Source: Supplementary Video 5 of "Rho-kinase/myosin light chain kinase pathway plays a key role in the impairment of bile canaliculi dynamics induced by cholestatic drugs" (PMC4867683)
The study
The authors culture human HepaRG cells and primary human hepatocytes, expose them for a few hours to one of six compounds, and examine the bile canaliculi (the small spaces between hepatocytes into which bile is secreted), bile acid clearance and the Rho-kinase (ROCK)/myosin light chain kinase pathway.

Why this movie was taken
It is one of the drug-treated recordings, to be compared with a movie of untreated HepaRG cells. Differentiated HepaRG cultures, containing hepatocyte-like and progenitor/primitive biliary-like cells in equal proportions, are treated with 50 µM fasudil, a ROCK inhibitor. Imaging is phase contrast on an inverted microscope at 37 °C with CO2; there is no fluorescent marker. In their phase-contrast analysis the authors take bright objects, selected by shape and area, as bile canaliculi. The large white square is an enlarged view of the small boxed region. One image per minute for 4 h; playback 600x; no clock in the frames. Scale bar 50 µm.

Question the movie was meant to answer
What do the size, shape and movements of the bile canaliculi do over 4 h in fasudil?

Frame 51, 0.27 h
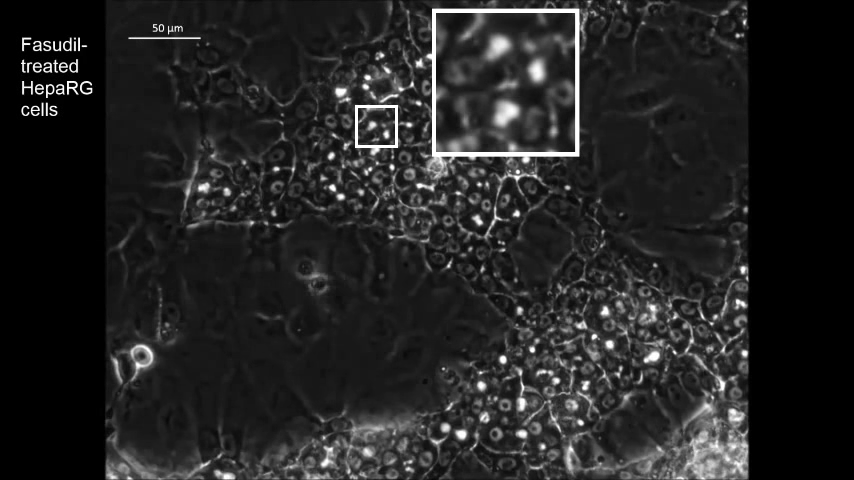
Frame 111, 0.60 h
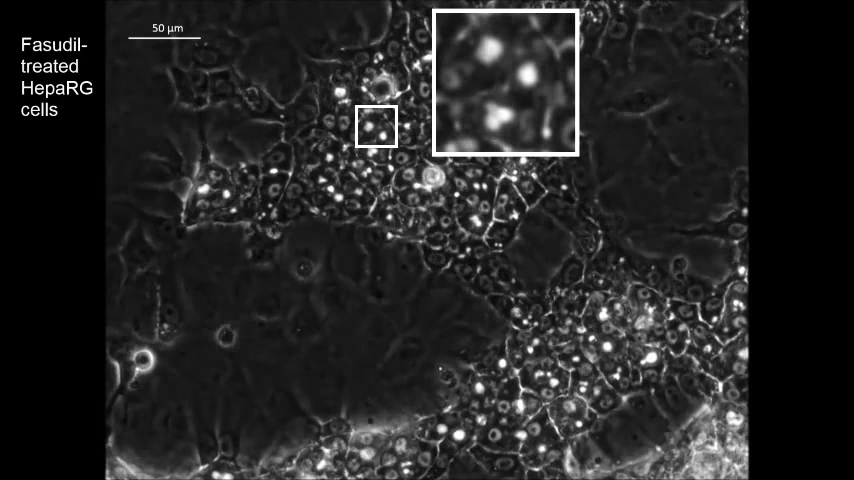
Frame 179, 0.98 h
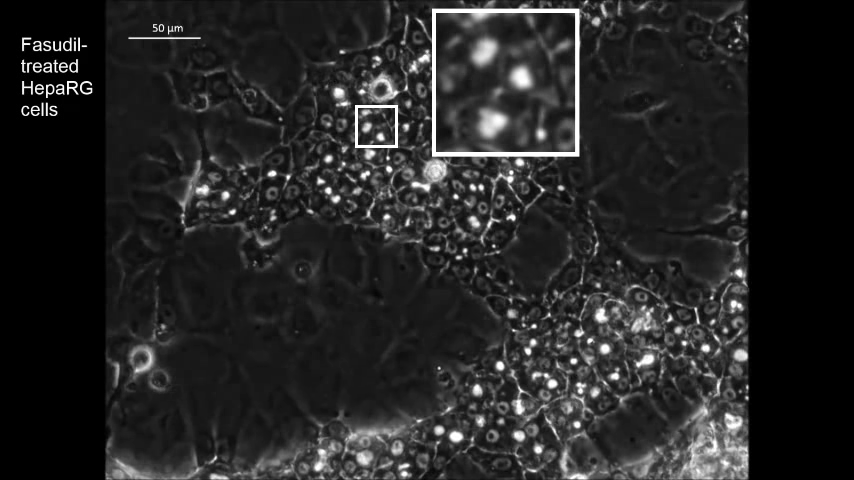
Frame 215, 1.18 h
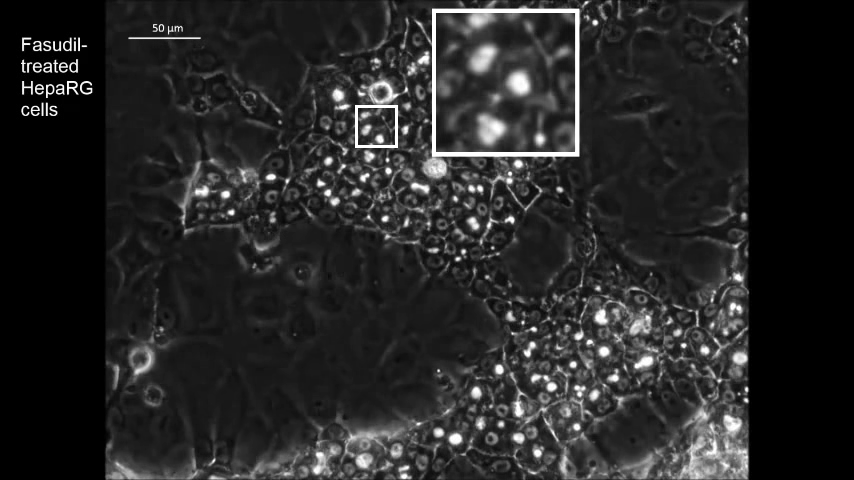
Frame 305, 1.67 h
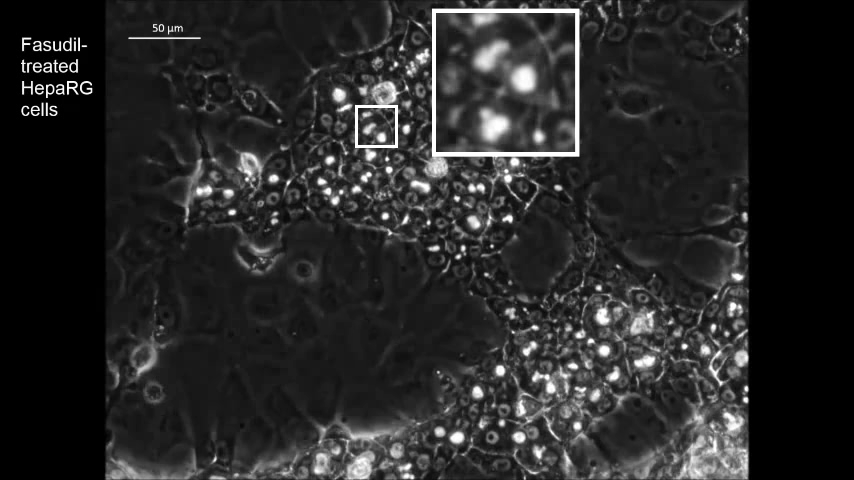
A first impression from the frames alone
A thin line-shaped canaliculus seems to gather into a single round bead. Seen: from about 0.27 h a narrow bright line along a cell contact ends in a small dot. Over the next hour or so the line fades while the dot becomes brighter and rounder, and by about 1.6-2.05 h a separate compact lumen remains, which later turns oval. Inference: a narrow tubular lumen may drain into one locally slack spot instead of widening along its length. If so, ROCK inhibition would turn tubes into beads as well as inflate existing spheres. This contrasts with the bar in the upper island, which keeps its length and widens, so line-shaped canaliculi may have two fates depending on starting width. A border moving out of focus beside an independently growing lumen is the main alternative.

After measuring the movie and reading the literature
A bile dot grows while its tail fades
In liver cells given the ROCK inhibitor fasudil, one tiny bile space with a thin bright tail swells into a separate bead and its tail later fades, but more than half of the brightening comes before the tail starts to fade, so there is no evidence that the tail empties into the bead.

The tests that would decide the claim, a bile tracer or canalicular marker in the line and a z-stack, cannot be run on this phase-contrast movie. The test that could be run, the order of events in the one measurable pair (1 of 1), came out against the line filling the dot.

In untreated HepaRG cells bile collects in rounded pockets that often carry a thin tubular tail. The first reader saw such a line in fasudil and proposed that it gathers into a bead. The structure is real: the dot and its line are followed in the inset and at native size, just below the drawn box. The dot's half-maximum area goes from 57 px at 0.27 h to 105 px at 2.05 h and 126 px at 4 h, and the line finally disappears. Thin-line signal over the whole field is stable, so this is not a general loss of focus.

The line first brightens about fivefold together with the dot and peaks near 0.7 h, when the dot has already made 58% of its brightness gain. It then fades unevenly, is at half its maximum at 2.05 h and is nearly gone only by 2.5-3 h. One neighbouring lumen without such a bright tail grows 2.9-fold against the dot's 2.3-fold by the same rule.

Some results go the other way. Later line loss and later dot gain are similar in size. At 3 of 3 further sites picked by eye, a bead grows and at least one arm fades. They were chosen because they looked tailed and growing, so they give no rate; in one the line appears after the dot, in one another arm persists, and in one the bead later dims. Automated counts failed their positive control and showed no excess growth where arms were lost. The dot is clipped from about 1 h and phase brightness is not volume.

The best reading, an inference, is a very small lumen that dilates while its tubular tail later closes or disconnects. A cell border moving out of view is the main rival.

The source paper already reports the general event: fasudil gives dilated, static lumens that lose their connection to tubular ones, and Fig. 6B shows a tailed teardrop becoming a sphere. Its Fig. 4 shows elongated lumens remaining in fasudil-treated primary hepatocytes, against beads as the general fate of tubes. What is left is one slow, small instance. Two fates set by starting width are untested.

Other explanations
1. The line is a cell border tilting or leaving focus beside an independently growing lumen: about 26%. For: many thin lines in the field are polygonal cell borders; neighbours shift and round up; fading is uneven with a partial recovery at 1.87 h. Against: the line ends at the dot and moves with it; overall sharpness is nearly constant.
2. Tube contents gather into the bead (first reader): about 10%. For: line loss over the measured segment after 0.75 h (about 5,100 units) is of the same order as the dot's later gain (about 7,000); at 3 of 3 further hand-picked sites a bead grows and at least one arm fades. Against: 58% of the gain precedes line loss; at (534,324) the line appears after the dot, about frame 215, and is lost by frame 601; at (410,44) the upper arm persists; at (282,139) the bead later dims and a rounded cell crosses it; line and dot changes are not reciprocal (r = +0.12, shift null 5-95% -0.62 to +0.37, a weak test); brightness is not volume and the dot is clipped.
3. Display, focus or rescaling artefact: about 1%. The pair is seen at native size too, and field-wide line content is stable.

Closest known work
Nearest: PMC4867683 (source, opened): same drug and cells, dilation to a sphere with loss of the tubular tail. What is left as new is only that one very small dot does this with a slower tail loss (beyond 2 h).
PMC8272035 (passages read): entacapone dilates HepaRG canaliculi within 3 h with ZO-1 loss; another drug, no tube-to-bead change in the passages read.
PMC8329733 (passages read): loss of Rab35 or Cdc42 gives spherical lumens in hepatoblasts; same shape outcome, genetic and slow.
PMC9930133 (passages read): contractile bulkheads oppose bile pressure; background only, no ROCK-inhibitor test in the passages returned.
PMC4743477 (opened): time-lapse of canalicular contraction; no tube-to-bead change.

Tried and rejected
Two automated searches for dots with line-shaped arms were dropped as evidence: nuclei and borders were picked, tracks merged, and the target's late arm score (39 to 43) was contaminated by a neighbouring lumen, so the positive control failed. Their raw counts gave no excess of growth with arm loss: a check, fasudil 8 of 26 arm-losing dots grew at least 1.3-fold against 143 of 256 arm-keeping and 41 of 60 unarmed; a check, 20 of 36 against 56 of 93. An earlier run gave no output. The first comparison of lumen growth used different thresholds (272 to 950 px) and is replaced by the matched one. The detrended correlation was uninformative. Template matching was modest because the box line overlies the area. The kymograph 22-36 px up crosses other borders. No micrometre conversion was used.

